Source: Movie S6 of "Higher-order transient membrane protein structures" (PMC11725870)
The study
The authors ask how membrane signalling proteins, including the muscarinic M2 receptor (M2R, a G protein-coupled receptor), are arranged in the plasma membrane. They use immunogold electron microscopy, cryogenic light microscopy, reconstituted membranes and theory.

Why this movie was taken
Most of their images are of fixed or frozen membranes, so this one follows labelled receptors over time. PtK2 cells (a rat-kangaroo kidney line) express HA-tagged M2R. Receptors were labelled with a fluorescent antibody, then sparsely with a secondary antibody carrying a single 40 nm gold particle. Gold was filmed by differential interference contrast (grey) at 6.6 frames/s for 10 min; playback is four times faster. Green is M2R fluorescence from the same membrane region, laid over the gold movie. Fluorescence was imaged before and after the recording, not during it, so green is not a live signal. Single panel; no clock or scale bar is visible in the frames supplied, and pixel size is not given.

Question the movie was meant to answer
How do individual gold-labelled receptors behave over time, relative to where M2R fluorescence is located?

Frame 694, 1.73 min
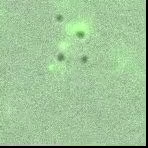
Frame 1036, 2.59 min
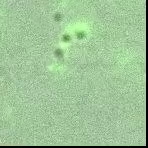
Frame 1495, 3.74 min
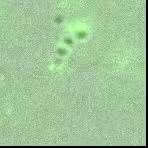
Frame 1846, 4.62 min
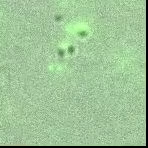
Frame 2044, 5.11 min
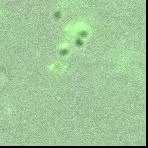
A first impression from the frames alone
One receptor crosses sparse membrane, then remains near the M2R-rich string for 8 min while still moving. Frames: between 0 and 2.00 min the label moves net about seven particle-image widths to the string. Over the next 8 min it stays among the dense patch, the smaller patch and their immediate surroundings, repeatedly changing site. Known: unrestricted diffusion would spread roughly as the square root of time, so a fourfold longer interval should give about twice the excursion. Inference: whatever retains it acts on the whole neighbourhood and not at one binding site, and it is leaky for each patch. This suggests a mesoscale attractive or corralled region containing smaller domains. Because the label moved freely earlier, permanent gold drag is an insufficient cause, although crosslinking acquired on arrival remains possible.

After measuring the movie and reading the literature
A roaming receptor stays among receptor-rich patches
In one movie, the one gold-tagged receptor seen crossing receptor-poor membrane reached a string of receptor-rich patches within two minutes and stayed among them for the remaining eight, but this single track cannot show what keeps it there.

The claim that needs testing, that a whole neighbourhood of patches holds receptors, cannot be tested here: there is one arrival, no departure, no matched control region and one movie. The single-track confinement test caught only 1 of 60 simulated corralled tracks.

What is seen is real. One of one newcomer crossed a net 57 pixels of receptor-poor membrane in about two minutes, reached the string of green patches, and stayed for the remaining eight. It lies on the green outline in 97% of later frames and never strays more than 3.6 pixels outside. Apart from a pause of about 78 seconds it keeps changing site, from the middle patch to the dense patch, out to the left and back. That motion depends on telling it from a neighbouring gold during close passes. If the two were exchanged, the newcomer would still have stayed, but almost motionless, which is closer to what the authors describe.

The reader argued that it spread too little for free diffusion. That is so if its earlier mobility is carried forward (0.7-4% of simulations), but not if its later mobility is used (15-51%). Starting after the pause, even the first comparison weakens to 5-8%. The earlier mobility is itself an uncertain baseline, because the approach was straighter than chance would usually give. Displacement keeps rising with time without a lasting plateau.

Slowing on arrival is likely but not clean. The diffusion coefficient roughly halves, with or without the pause, yet single steps in one later stretch are as large as before, and the link between step size and local green is not significant. Slower motion and confinement could both produce this.

Two further facts weaken a receptor-specific cause. A gold in dim membrane stayed within a few pixels for almost six minutes. And the 'free' phase was probably already about ten times slower than M2R usually is (pixel size inferred), so antibody and gold crosslinking remains possible.

The best reading is slow motion in receptor-rich membrane. The supplement describes this very movie as exchange between large clusters with longer immobilisation on contact, and Fig. S7 and SI Figure 11 show slowing and pausing in other recordings. What remains is one measured long stay, probably mobile. Mobile but retained channels are already known from Kv2.1 clusters. The decisive experiment is many tracks with a monovalent label, counting escapes from strings and from matched green-poor membrane, with green imaged throughout.

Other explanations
1. Region-wide attraction or corral holding smaller leaky patches (the reader's view), about 15%. For: R changes site and stays within 3.6 px of the outline; compactness is unusual for its earlier mobility. Against: not needed once its later mobility is used; no lasting MSD plateau. Simulated corrals with the outline's shape give median Rg 9.1-12.6 px, so R's 8.7 is compatible but not diagnostic.

2. Crosslinking or drag by antibody and gold, increased on arrival, about 20%. For: 1.5 h primary then 1 h gold secondary, both multivalent as a class (established knowledge). Pre-arrival D is about 0.0065 um2/s if pixels are 65 nm (inference from 100x objective and a 6.5 um camera pixel; not stated), against 0.05-0.10 um2/s quoted for M2R in cells. So 'moved freely earlier' is doubtful. Against: R keeps moving.

3. Local cell structure unrelated to M2R, about 15%. For: gold A, in dim membrane (mean green 3 v mostly 15-50 for R on the string), stayed within Rg 1.7 px for its first 320 steps (5.7 min): 1 of 1 gold in dim membrane near the string also remained local. Against: A is slow throughout and next to the patch halo.

4. Label swap: retention survives, motion does not. 

5. Stage drift: step correlations of R with the others are -0.05 to 0.15, so jitter is not shared. But golds A, B and C creep upward by about 19, 8 and 9 px over a static green image, so late overlap is uncertain by several px.

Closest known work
Nearest, opened: PMC11725870 (source), same movie; reports exchange between large clusters and longer immobilisation on contact. Left over: a measured 8-min stay of 1 of 1 newcomer, probably mobile rather than immobilised for most of it. 
PMC6380216 (Kv2 review, opened at passages): channels mobile in micron-sized clusters and once thought held by an actin perimeter fence; same idea of retention without static tethering, different protein, one cluster rather than a group of patches. 
PMC3418229 (opened at passages): receptors slowed, confined and dwelling for seconds at synapses; argues dwell and explored area, not D, report trapping; different sites and time scale. 
PMC3605596 (opened at passages): M2R in CHO and HL-1, D about 0.1 um2/s, Brownian, no clustering; differs in density and small label. 
PMC5500227, PMC5057110, PMC6226389: found, not opened (abstracts only); actin compartments, cages, single-track confinement inference.

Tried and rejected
Simple assignment tracking swapped R with C; replaced by joint fitting after a first script failed on a type error. Shared jitter as the source of R's motion rejected. Synchronous quieting of golds at index 132-205 is not general: windowed step-size correlation R-C 0.53, R-A -0.17. Self-matched confinement test almost powerless (1 of 60). Green-step correlation dropped as evidence after the circular-shift test. Post-pause repeat of the retention test lost significance (5-8%). Directed approach: net 57 px over 110 steps has p about 0.001 for Brownian motion at the 20-step D, so the approach may include flow or bias, and its mobility is then a poor baseline; one event, not pursued.

